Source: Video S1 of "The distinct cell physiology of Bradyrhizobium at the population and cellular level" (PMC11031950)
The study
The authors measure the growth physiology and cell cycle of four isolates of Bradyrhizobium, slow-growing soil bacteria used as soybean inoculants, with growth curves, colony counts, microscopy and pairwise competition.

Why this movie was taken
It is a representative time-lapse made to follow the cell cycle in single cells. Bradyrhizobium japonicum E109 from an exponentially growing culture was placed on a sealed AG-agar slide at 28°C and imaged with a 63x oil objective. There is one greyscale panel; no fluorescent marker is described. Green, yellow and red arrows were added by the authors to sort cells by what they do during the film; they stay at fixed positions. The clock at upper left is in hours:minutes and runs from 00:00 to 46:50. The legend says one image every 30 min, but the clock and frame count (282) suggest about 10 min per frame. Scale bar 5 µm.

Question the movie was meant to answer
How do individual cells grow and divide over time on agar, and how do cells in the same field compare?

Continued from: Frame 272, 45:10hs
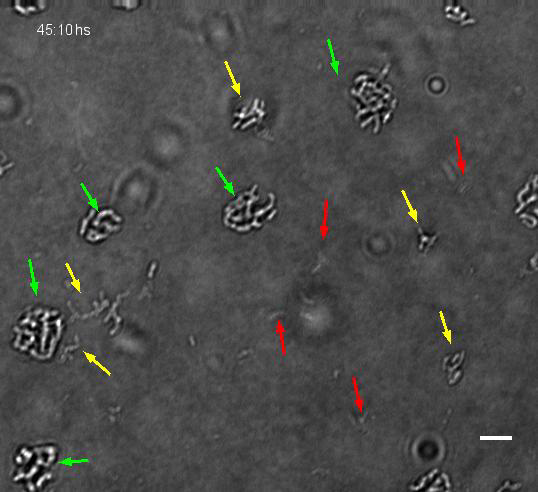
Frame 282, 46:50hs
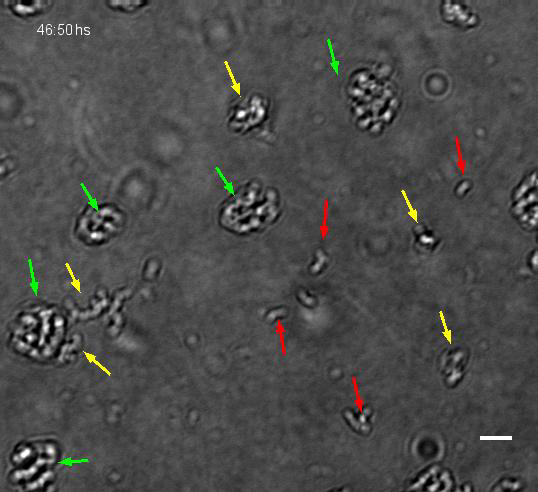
The population ends the film at a standstill, with dividing and barely growing lineages still side by side. From 45:10 to 46:30 every colony keeps its outline and no cell separates, extending the plateau to about nine hours. The thicker rods and rounder colonies at 46:50 come from a focus shift, not a burst of growth.

That shift brings the red-arrow cells back as short, intact bodies, so their fading was not lysis. The right-hand one last measured about 2 µm in sharp focus, and the lowest group, which first divided at 02:30, remains a small V. They kept their envelopes for nearly two days but may be dormant, damaged or dead.

Since all were plated together and only some built microcolonies before the common stall, differences among cells, such as age, inherited pole or prior damage, probably set who grew. A slide-wide limit on oxygen or nutrients could then have stopped the rest, but the film cannot identify either cause.

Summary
*Bradyrhizobium japonicum* cells elongate slowly and divide, and the agar keeps daughters close enough to show their lineage. New wall probably goes in mainly at one pole, as in the related Sinorhizobium (PMC7822825), but this is not visible here. Divisions often show as a bend or offset that becomes a gap. A rod at the lowest red arrow separated at 02:30, and the upper left yellow-arrow lineage split by 11:30, at 19:10 and at about 24:00, each time off-centre. By 08:40 some lineages were building microcolonies while neighbours had yet to divide. Between 14:40 and 26:30 the central colony grew from about 25 to 44 µm² and the far-left one from 25 to 59 µm², which corresponds to doubling in roughly 15 and 9 hours. Elongating rods bent and packed together, and colonies sometimes shifted in steps (18:20, 22:30, 24:20), probably as pressure overcame contacts. Most colonies nearly stopped expanding after about 26:30, isolated families went on dividing or rearranging for several hours, and from about 37:50 almost everything stood still, perhaps through oxygen or nutrient limitation. Some red-arrow cells stayed short and intact to the end, though their viability is unknown.

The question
The movie answers this partly. Cells grow by elongation, then divide with daughters held at an angle or side by side. The clearest division is the left yellow-arrow arc, still joined at 19:00 and separated by 19:10. Its intervals were about seven and a half hours (11:30 to 19:10) and five hours (to 24:00), but its shorter sister took until about 28:00. Cells in one field differ strongly: green-arrow cells become microcolonies, yellow-arrow cells mostly form small families, and red-arrow cells grow little. These classes are not absolute, since the lowest red-arrow cell divided early and one of its daughters forked, probably dividing again, by 16:30. Focus changes, crowding and possible growth out of plane prevent reliable counts and a population-wide cycle time.

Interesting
First, unequal sisters had unequal fates. In the left yellow lineage, the 19:10 division left daughters of about 4.5 and 2.5 µm; the longer grew to 5.8 µm and divided in five hours, while the shorter stayed near 2.5 µm for at least ten. The 11:30 pair behaved similarly. I am fairly sure of the pattern in this one lineage, but birth size and pole age are confounded. In Sinorhizobium the slightly smaller daughter also starts chromosome segregation later (PMC7822825). Pulse-chase labelling with fluorescent D-amino acids, plus lineage tracking, would test it.

Second, Y-shaped groups at the right-hand yellow arrow and beside the left family persist throughout. In the sharpest planes one limb of the right-hand Y is set off by a gap, so it is probably several cells touching rather than a true branch. They could be unseparated sisters or cells held by a polar adhesin; a relative, *B. ottawaense*, attaches to roots through its unipolar polysaccharide (PMC12727192). Membrane and DNA stains could find septa, and adhesin mutants could test attachment.

Third, some red-arrow cells barely grow while neighbours multiply, suggesting dormancy, damage or death. The lower central one keeps its length for over a day. The upper central one gains a side lobe between 16:00 and 21:00, and the right-hand one appears to lengthen from about 1.1 to 2 µm, so very slow growth or late division is likely in at least one of them. Viability dyes, fresh medium and improved aeration could separate these states and also test whether oxygen or nutrients caused the late stall.

